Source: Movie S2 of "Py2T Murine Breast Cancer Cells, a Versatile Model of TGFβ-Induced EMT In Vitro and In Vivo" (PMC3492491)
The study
The authors derive a cell line, Py2T, from a breast tumour of an MMTV-PyMT transgenic mouse (FVB/N background) and test how growth factors, including TGFβ, affect its morphology, marker expression, migration and invasion, in culture and after transplantation into mice.

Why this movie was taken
It is the TGFβ-treated half of a scratch wound assay; a companion movie shows untreated cells. Cells treated with TGFβ for 13 days were grown to a confluent monolayer, kept overnight in starving medium (2% FBS in the methods), scratched, and filmed in an IncuCyte live imaging instrument. Single panel, greyscale, no fluorescent marker. The dark masking at left and right is a fixed overlay marking the edges of the initial gap at 0 h; the light central area is the original gap. The printed clock runs from day 0, 0:00 to day 1, 0:00 (24 h). Scale bar 200 µm. The frame interval is not stated.

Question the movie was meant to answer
How do TGFβ-treated cells move into the gap, in what manner and how fast, and how far is it filled by the end?

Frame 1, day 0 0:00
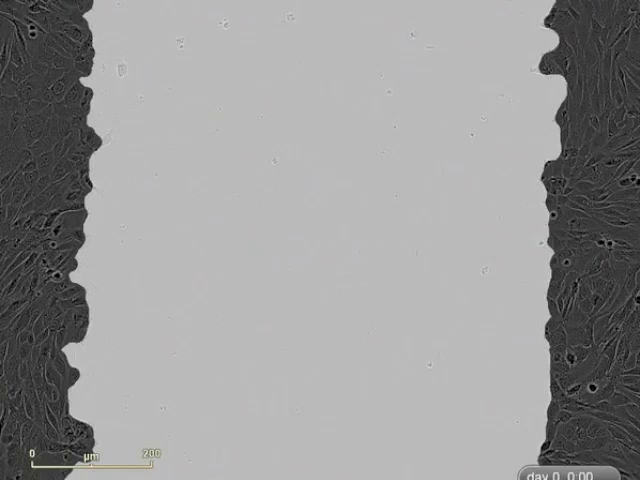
These are Py2T breast tumour cells after 13 days in TGFβ, a confluent sheet from which a scratch has just removed a strip of cells. In other mammary epithelia, sustained TGFβ signalling through Smads drives an epithelial-mesenchymal transition: E-cadherin junctions weaken, actin reorganises into stress fibres, and front-rear polarity replaces apical-basal polarity. The sheet fits that state, since many cells are long, spindle-shaped and aligned in swirling bundles, although broader, flatter cells lie among them; shape alone cannot show which junction proteins remain.

Scratching frees the border cells from contact on one side. Such cells normally respond through Rac-driven lamellipodia, new integrin adhesions and myosin-driven retraction of the rear. The assay asks whether these cells then advance as a connected sheet or break away singly, and how fast. Low serum should limit proliferation without abolishing it, so division could still contribute to filling.

For now the cells have not visibly begun to migrate. Both margins are abrupt and scalloped, with hardly any protrusions beyond them, and the roughly 770 µm between them holds only scattered remnants, probably scratch debris. A few rounded cells within the sheet may be dividing or dying; one frame cannot distinguish these.

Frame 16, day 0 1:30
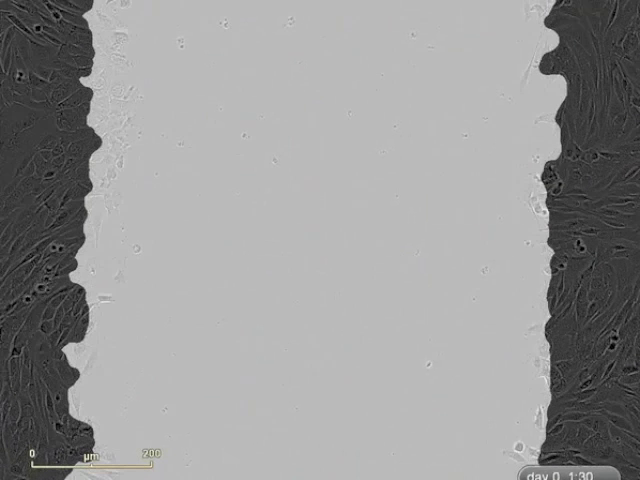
The border cells have polarised toward the free space and begun to migrate, after little advance in the first half hour. That delay fits the time needed to build lamellipodia and new adhesions after wounding. Along the upper left margin, several neighbouring cells have moved their bodies as well as their edges 50-80 µm into the gap, while debris in the gap centre stays put, so this is not stage drift. Elsewhere the cells mostly extend broad, flat protrusions or thin processes 10-40 µm long, including a slender spindle on the upper right.

The uneven, ragged front suggests that cells are advancing semi-independently, as expected if TGFβ has weakened their junctions, but most still touch the sheet and none has clearly broken away far ahead. Ninety minutes is too short for proliferation to explain this; crawling and spreading probably dominate. Within the sheet, cells also shift, and a rounded cell near the right margin appears to respread, perhaps after mitosis.

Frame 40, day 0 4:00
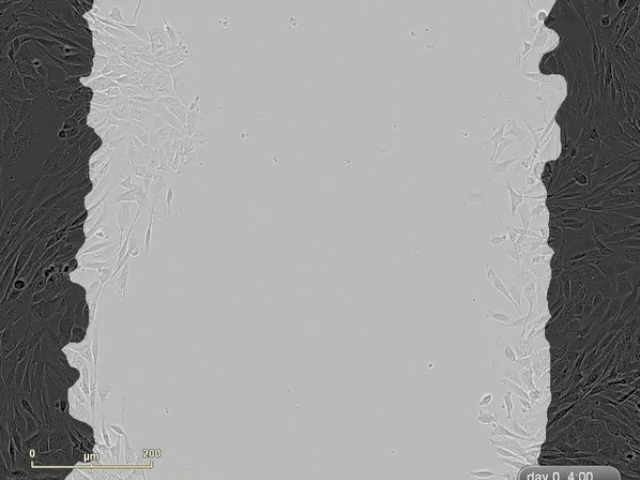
The TGFβ-treated cells have moved from starting out to sustained crawling on both sides, and the front is loosening. The upper-left lobe, still mostly contiguous with broad cells among spindles, has advanced roughly another 90-100 µm, about 35-40 µm/h. Cells behind it follow and keep the space filled. The right side started later but now has many cells 60-100 µm into the gap, often with bare space between them, while much of the lower-left margin lags.

Single cells began to separate by about 2:00. One left the lower-left margin and ran about 185 µm between 1:30 and 3:30, roughly twice the lobe's speed but almost entirely along the wound. Another moved out alone at the lower-right border, then turned along the wound and drifted partly back. Such turning is expected when weak cell-cell contact lets each cell set its own Rac-driven front, although junctions are not visible here. Most cells still touch neighbours, so this is loose streaming with occasional escape. Rounded pairs may be divisions, but migration probably dominates.

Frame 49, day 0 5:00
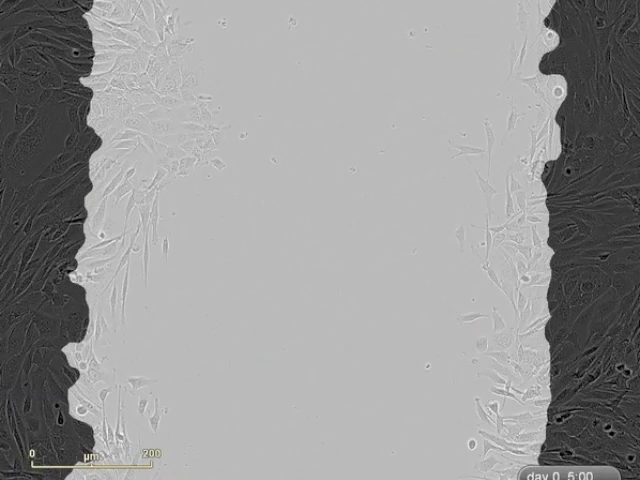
The TGFβ-treated cells keep crawling as a loose stream, but the fastest movers are not the best gap-fillers. The upper-left lobe has gained about another 40 µm, keeping its earlier pace while its cells remain closely packed. The detached spindle below it travelled about 80 µm in the hour, and a lone cell ahead of the right front about 65 µm, yet both moved mostly along the wound. Individual motility therefore exceeds net front advance. Neighbours crowding behind probably keep the lobe directed, whereas isolated cells, lacking that contact cue, steer by their own Rac-driven fronts.

The lagging lower-left margin has now released several more cells, the farthest about 140 µm beyond the original edge, with bare substrate between them. On the upper right, slender and branched cells have pushed up to about 60 µm farther. Gaps between these cells suggest weak or short-lived adhesion. Bright rounded cells near the upper-right edge may be in mitosis, but no division can be confirmed, and migration still accounts for most filling.

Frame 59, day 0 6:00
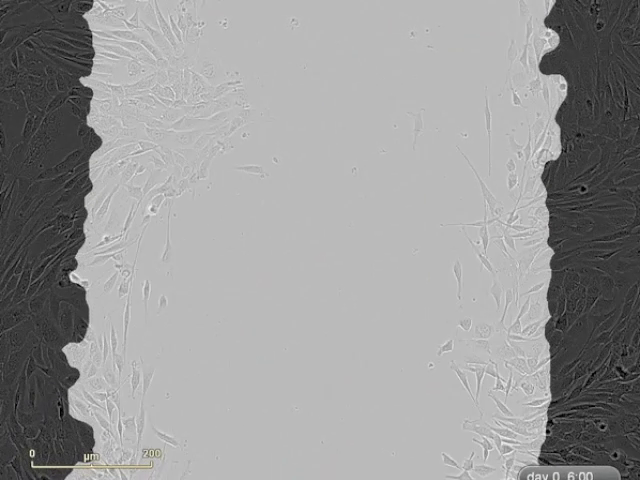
The front is starting to scatter: cells now break away across the gap as well as along it. A branched cell ahead of the upper-right margin crawled about 80 µm into bare space and now sits roughly 230 µm from the original edge. On the opposite side, a small cell at the tip of the upper-left lobe detached and moved about 55 µm inward, becoming a spindle pointed across the gap. This weakens my earlier idea that isolated cells mainly turn along the wound; loss of contact frees their direction rather than setting it, since the spindle below the lobe still ran about 95 µm parallel to the margin.

The lobe itself gained about 50 µm as a packed group. Some right-hand cells instead extended long, thin processes with little body movement, and a cell leaving the lobe dragged a long tail. Protrusion is probably outrunning adhesion release at the rear, consistent with a mesenchymal state. I see no clear division.

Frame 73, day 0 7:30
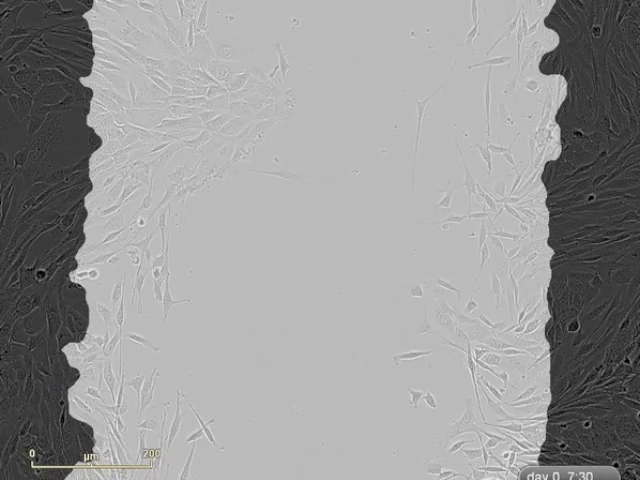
The TGFβ-treated cells now fill the gap in two ways at once. The upper-left lobe gained about 70 µm as a packed stream, 45-50 µm/h, slightly above its earlier pace, while the lower-right front is shedding single cells, the farthest about 250 µm from the original edge.

Detachment still doesn't ensure progress. The branched cell ahead of the upper-right margin shifted early, then stalled with two diverging leading arms and a tail, stretched to roughly 170 µm. Competing protrusions and a rear that is slow to release its adhesions probably hold it in place. The spindle that left the lobe continued inward, but only about 45-50 µm.

Two small lower-right cells lie side by side after approaching from separate positions, so they are not newly divided sisters. Spindles cross at the lower left, suggesting weak contact inhibition, though overlap and contact look alike here. A rounded pair at the left margin could be dividing, but migration still dominates.

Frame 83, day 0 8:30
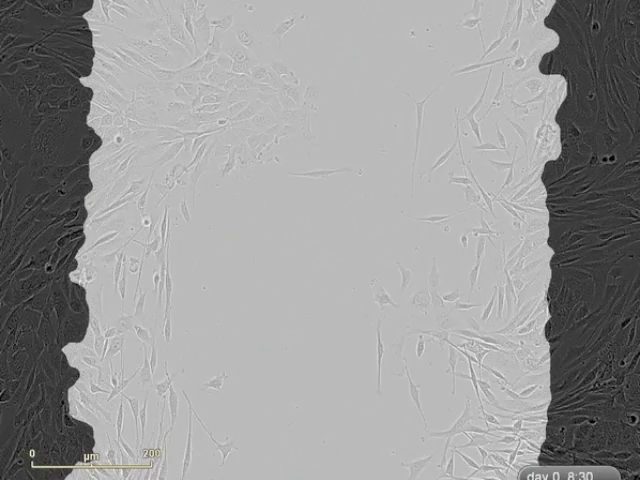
The TGFβ-treated cells keep their spindle form but change direction and partners freely, so part of their motion does not close the gap. The upper-left lobe gained only about 35 µm, slower than before, while the spindle ahead of it crawled inward about 65 µm.

Contacts are short-lived. The lower-right pair has probably separated, one cell stretching into a long spindle while the other stayed compact and moved along the wound. The crossed lower-left spindles also parted, one trailing a process about 100 µm long. This fits weak adhesion.

A lower-left cell withdrew its protrusion into the gap and aligned with the margin, and a lower-right spindle rotated similarly after moving inward. Probably a competing front won. The branched upper-right cell remains stalled.

Behind the right margin, a rounded cell became a close pair within about half an hour, the best evidence yet for division. The left-margin pair became lumpy rather than respreading, so death or debris now seems likelier there. Migration still dominates filling.

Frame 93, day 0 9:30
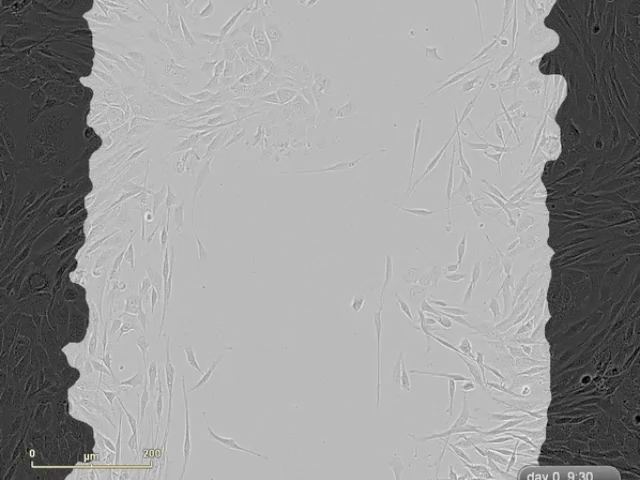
The TGFβ-treated cells are resolving conflicts between front and rear, and solitary crawling now supplies much of the deepest advance. The stalled branched cell ahead of the upper-right margin withdrew both arms and shortened into a simple spindle, its body moving about 70 µm toward its former tail. One Rac-driven front probably won after contractility collapsed the others, so its stall was only temporary.

Rear release shows at the lower left, where a cell lost its long tail within half an hour and became a compact spindle. By contrast, the spindle ahead of the lobe moved its body about 35 µm while its tail barely moved.

The lobe gained only some 20 µm, slowing again, and a cell now sits separately beyond its tip. From the right, an upper cell crawled inward about 75 µm overall, and a lower one reached roughly 320 µm from the original edge. A rounded lower-right cell became oval without forming a pair, so rounding alone does not establish division.

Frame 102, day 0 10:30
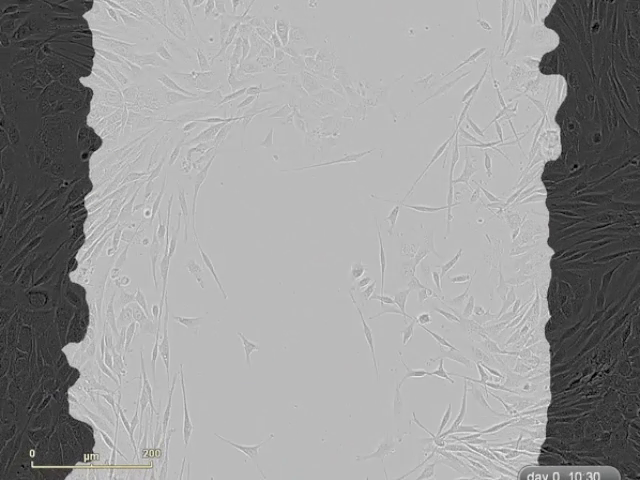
The TGFβ-treated cells are clearly dividing as well as migrating. Behind the right margin, one rounded cell became two round bodies by 10:00, and both had flattened by 10:30, the full course expected of cytokinesis and respreading. Low serum and prolonged TGFβ have therefore not stopped the cell cycle, though crawling still supplies most filling. Another right-hand cell has rounded up without splitting, and three compact bodies now lie where a lone leading cell was, which could be division or convergence.

The upper-left lobe has recovered, gaining roughly 50 µm and nearly absorbing the cell ahead of its tip, so its slowing was temporary. It now lies within about 100 µm of the right-hand cells.

Single cells remain erratic. An upper-right spindle ran about 120 µm, mostly along the wound, while a lower-left cell crawled about 65 µm inward and became three-pronged, probably from competing protrusions. The spindle ahead of the lobe barely moved, its tail still extended.

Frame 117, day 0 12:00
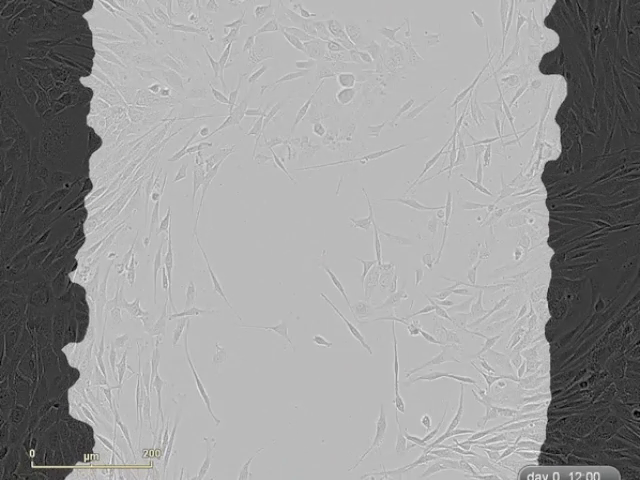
The TGFβ-treated cells from opposite margins are now meeting, bridging the upper gap loosely rather than sealing it. The upper-left lobe's foremost cells gained about 50-70 µm and now lie among or beside right-hand spindles, with bare substrate between them. The lobe also looks less tightly packed, though sharper focus may exaggerate this. As space ahead runs out, directional crowding probably gives way to individual steering.

In mid-gap, the three-pronged cell crawled about 60 µm inward. The compact bodies at the right front gave way to spreading cells, the farthest about 370 µm from its edge, so leaders from the two sides are only some 70 µm apart. The spindle ahead of the lobe resumed, its tail now following its body.

Two large bodies bulge side by side within the lobe at 12:00, but each lies where a separate broad, flat cell lay at 11:30, so two neighbours probably contracted together rather than one dividing. A smaller, tight pair that appeared farther back in the lobe is the likelier division. By contrast, a lower-right cell has stayed rounded without splitting for 90 minutes and now looks lumpy, suggesting mitotic delay or death. Crawling still dominates filling; the lower gap remains largely open.

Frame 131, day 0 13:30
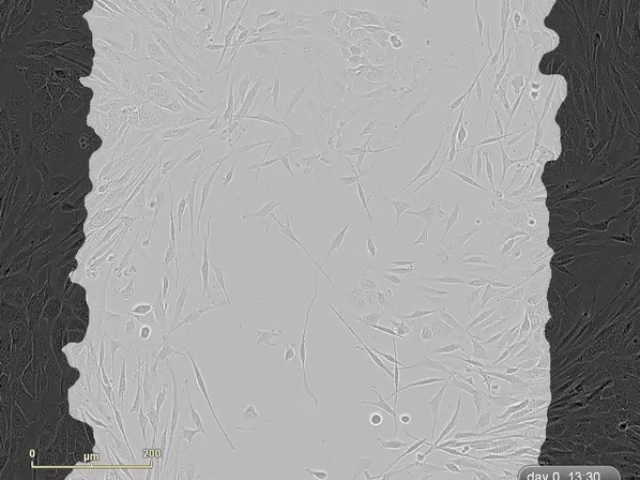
The TGFβ-treated cells are now interleaving in mid-gap, closing it by solitary crossing rather than by a joined front. A spindle that had led from the right side crawled roughly 110 µm obliquely toward the opposite margin in 90 minutes, and is probably past the midline with a long tail behind it. The three-pronged cell lost its extra protrusions and became a slender spindle about 190 µm long, lying along the wound after only 40 µm of inward progress. One front probably won, but pointed the wrong way for filling. Much bare substrate remains between leaders, especially lower down.

Division continues, and now inside the original gap. Just inside its right edge, a cell that was round at 13:00 is a close pair, as expected of new daughters. At the lower left, about 100 µm inside the original edge, two large rounded bodies each replaced a separate spindle within half an hour and lie some 40 µm apart, so they are probably two cells entering mitosis together rather than sisters. The two bright spheres at the lower right are also separate cells; one had already rounded by 13:00 with its tail still attached, so mitosis or detachment remains possible for each. Crawling still supplies most of the filling.

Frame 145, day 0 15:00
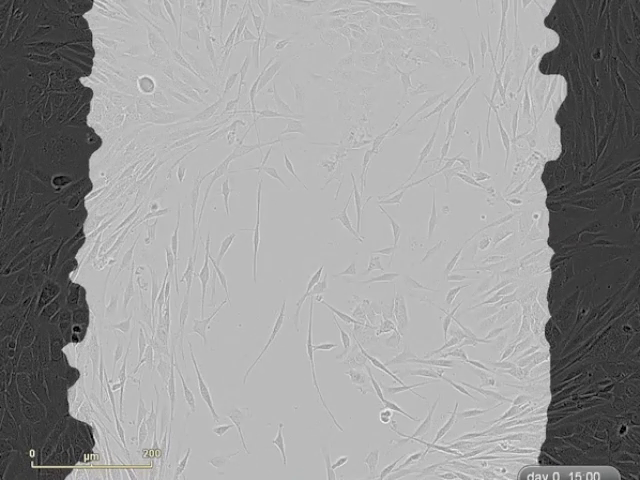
The TGFβ-treated cells keep cycling while they crawl, and division now clearly adds cells inside the original gap. On the upper right, a spindle that had swollen into an oval by 13:30 was two round bodies by 14:00, and only flattened spindles remained by 14:30, the full course of cytokinesis and rapid re-adhesion. The two rounded lower-left cells gave way to a cluster of smaller bodies by 14:00 and to flattened cells by 14:30, as expected if both divided. In the upper-left lobe a tight pair appeared at 14:30, and another large cell has rounded up by 15:00, perhaps for mitosis. The two lower-right spheres met different fates: one respread into a single small spindle by 14:30, while the other stayed round until 14:30 and is now two abutting bodies, probably at cytokinesis.

Crossing the midline brings no steady progress. The leader from the right probably shifted another 50 µm toward the opposite margin, then turned along the wound. The slender mid-gap spindle hardly moved its body while its process stretched to roughly 230 µm in total, so rear adhesion probably still restrains it. Lower down, a small spindle moved about 75 µm, partly across the gap, but bare lanes remain.

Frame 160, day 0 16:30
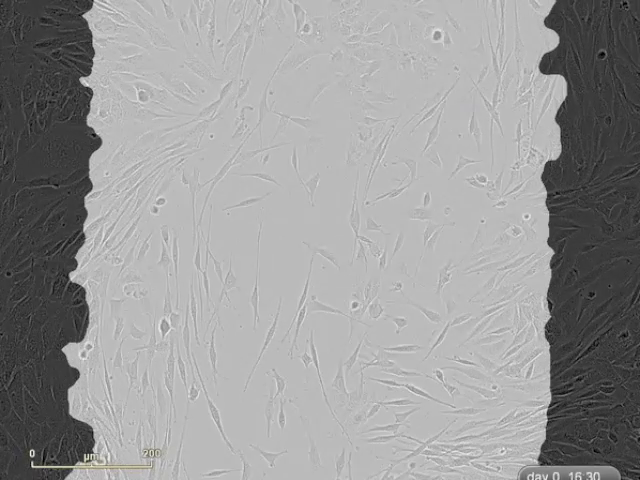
The TGFβ-treated cells keep cycling inside the gap, so division continues to add cells close to the advancing front. Among the lower-left spindles, two round bodies appeared side by side by 15:30 and had given way to spindles by 16:00, as expected of cytokinesis and quick re-adhesion. The two abutting lower-right bodies had become spiky and spread by 15:30, which fits daughters respreading rather than death. The large round lobe cell stayed smooth until 15:30, broke into a knobbly cluster at 16:00, and by 16:30 was a smaller, partly flattened body. Cortical blebbing at mitotic exit or apoptosis could each explain this. Another cell near the upper right rounded up by 16:00.

Crawling remains poorly aimed. The leader from the right that had crossed the midline and turned moved its body roughly 110 µm, about 70-75 µm/h, almost entirely along the wound with its tail trailing, and so came no closer to the opposite margin. Fast motility without a shared direction probably explains why bare lanes persist in mid-gap.

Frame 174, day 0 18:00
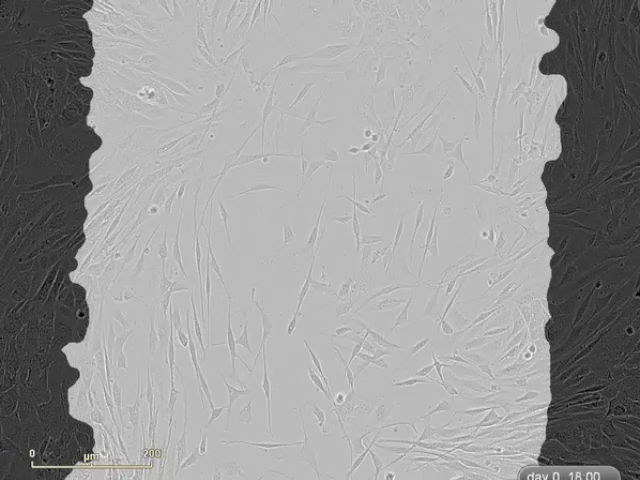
The TGFβ-treated cells can stop crawling, divide within the gap and re-spread within about an hour, so migrating cells themselves add to filling. The long lower-left spindle at the front probably did this: it rounded up by 17:00 with its tail still attached, became two round bodies by 17:30, and gave way to spread, process-bearing cells by 18:00. A retained tail probably anchors the rounded cell and guides re-spreading. A bright neighbour also became a close pair at 17:00, then flattened. New round pairs near the right margin and in upper mid-gap are probably daughters, but convergence isn't excluded. In the upper-left lobe, a bright knobbly cluster has reappeared where a body had flattened; apoptotic blebbing or another division could explain it.

Crawling still closes space inefficiently. A lobe-edge cell now bridges toward mid-gap cells with a thin process, and lower-right spindles cross in a star, consistent with weak contact inhibition. Cells span the whole width, but bare pockets persist left of mid-gap and below.

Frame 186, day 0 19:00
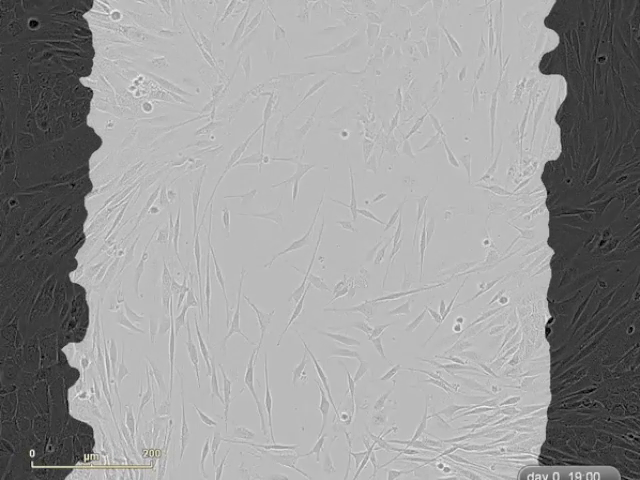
The TGFβ-treated cells keep dividing on both sides of the original right edge while their contacts are remade within half an hour. In the sheet behind that edge, a round pair appeared by 18:30 and had partly flattened by 19:00. Well inside the gap, some 150 µm from the same edge, an oval rounded cell seen at 18:30 gave way to two adjoining round bodies by 19:00, as expected of cytokinesis, and the earlier pair nearby flattened among the spindles. Another cell there has newly rounded.

The upper mid-gap bodies had gone by 18:30 and flattened cells lie in their place, so daughters respreading remains the likeliest reading, although one round cell with a long tail nearby shows that not all of them settled at once. In the upper-left lobe, the knobbly cluster has become several separate small spheres without respreading, which now favours apoptotic fragmentation.

The lower-right star of spindles broke up, supporting brief, weak contacts. Long spindles now reach from the right into mid-gap, but their varied orientations leave bare pockets in the centre and below.

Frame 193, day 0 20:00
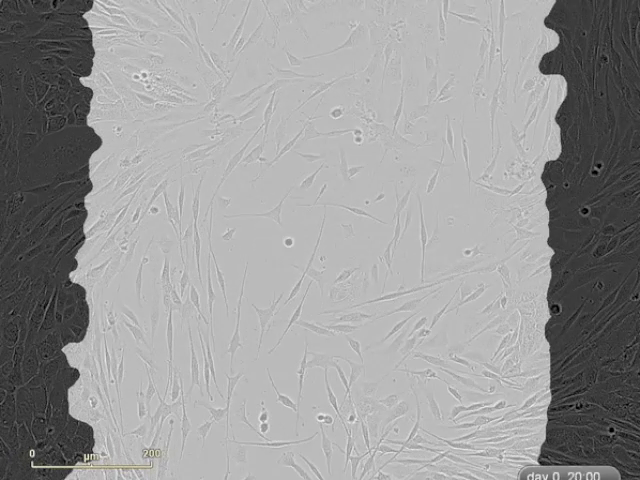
Division has become a substantial second source of cells within the gap, as several TGFβ-treated spindles round up and split almost together. In the lower mid-gap, two large round cells present by 19:30, where spindles had lain at 19:00, are now close pairs, as expected of cytokinesis. A third had gone by 20:00, with spindles in its place. Above, a spindle in open space was replaced by a single sphere, probably entering mitosis. Near the right edge, the newly rounded cell had probably split by 19:30 and flattened by now.

This cluster of mitoses about 20 h after scratching could reflect cells re-entering the cycle once released from crowding, when spreading and integrin signalling favour growth, though chance timing is possible. Rounding temporarily halts crawling, and central spindles mostly reoriented or extended processes, so bare pockets persist. In the upper-left lobe, the small spheres still haven't respread, further favouring apoptosis.

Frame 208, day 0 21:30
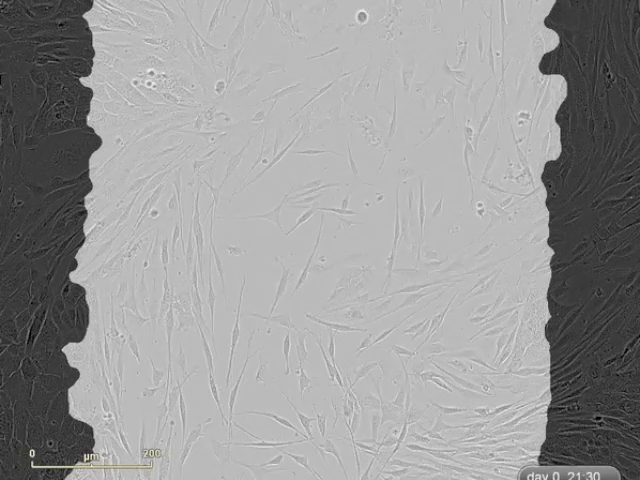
The burst of mitoses is resolving into migrating daughters while new ones begin, so TGFβ-treated cells keep adding to the gap without pausing together. The lower mid-gap pairs had left only spread cells and spindles by 20:30, a rapid rebuilding of adhesion after cytokinesis. Among the lower-left spindles, an oval cell with a tail became two round bodies by 21:00, and only flattened cells remained by 21:30. Near the right edge, two spheres seen at 21:00 each gave way to a close pair, probably daughters.

The sphere I read as entering mitosis in open space was gone by 20:30 with no obvious pair, so respreading or detachment is also possible. In the upper-left lobe the small spheres still have not respread, consistent with apoptosis.

Crawling remains poorly directed: lower-left spindles mostly lie along the wound, and the branched mid-gap cell held its position with its long process extended. Bare patches therefore persist around it, although the lower gap is increasingly populated.

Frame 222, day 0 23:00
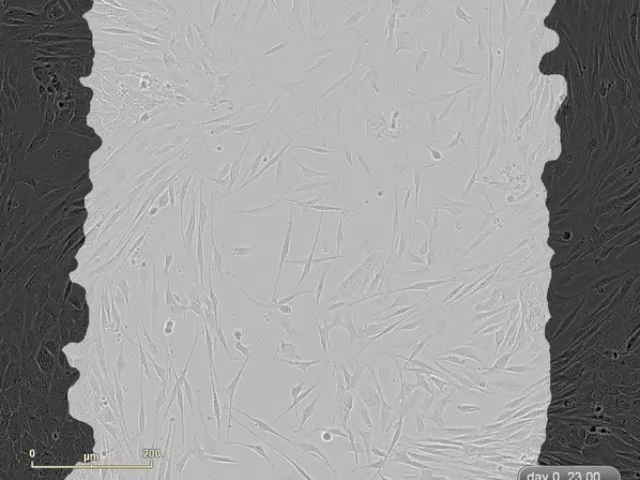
The TGFβ-treated cells are still dividing throughout the gap, so the wave of mitoses I called resolving is better read as sustained proliferation. In the lower mid-gap, a rounded cell seen at 22:00 was a close pair by 22:30 and had given way to spread, branched cells by 23:00. At the lobe's edge, another went from sphere to pair to flattened in the same hour, and the right-edge pairs had respread by 22:00. A spindle left of mid-gap drew its body into a bulb with its tail still attached, rounded up, and now lies as two adjoining bodies. A new pair lies at the lower left.

Crawling still adds little directed closure. The branched mid-gap cell probably withdrew its side process and shortened into a spindle lying across the gap, yet it shifted only about 45 µm. Beside it another cell stretched along the wound, and spindles there cross at right angles, consistent with weak contact inhibition. Division is therefore thickening a loose, poorly aligned population, and bare pockets remain left of centre.

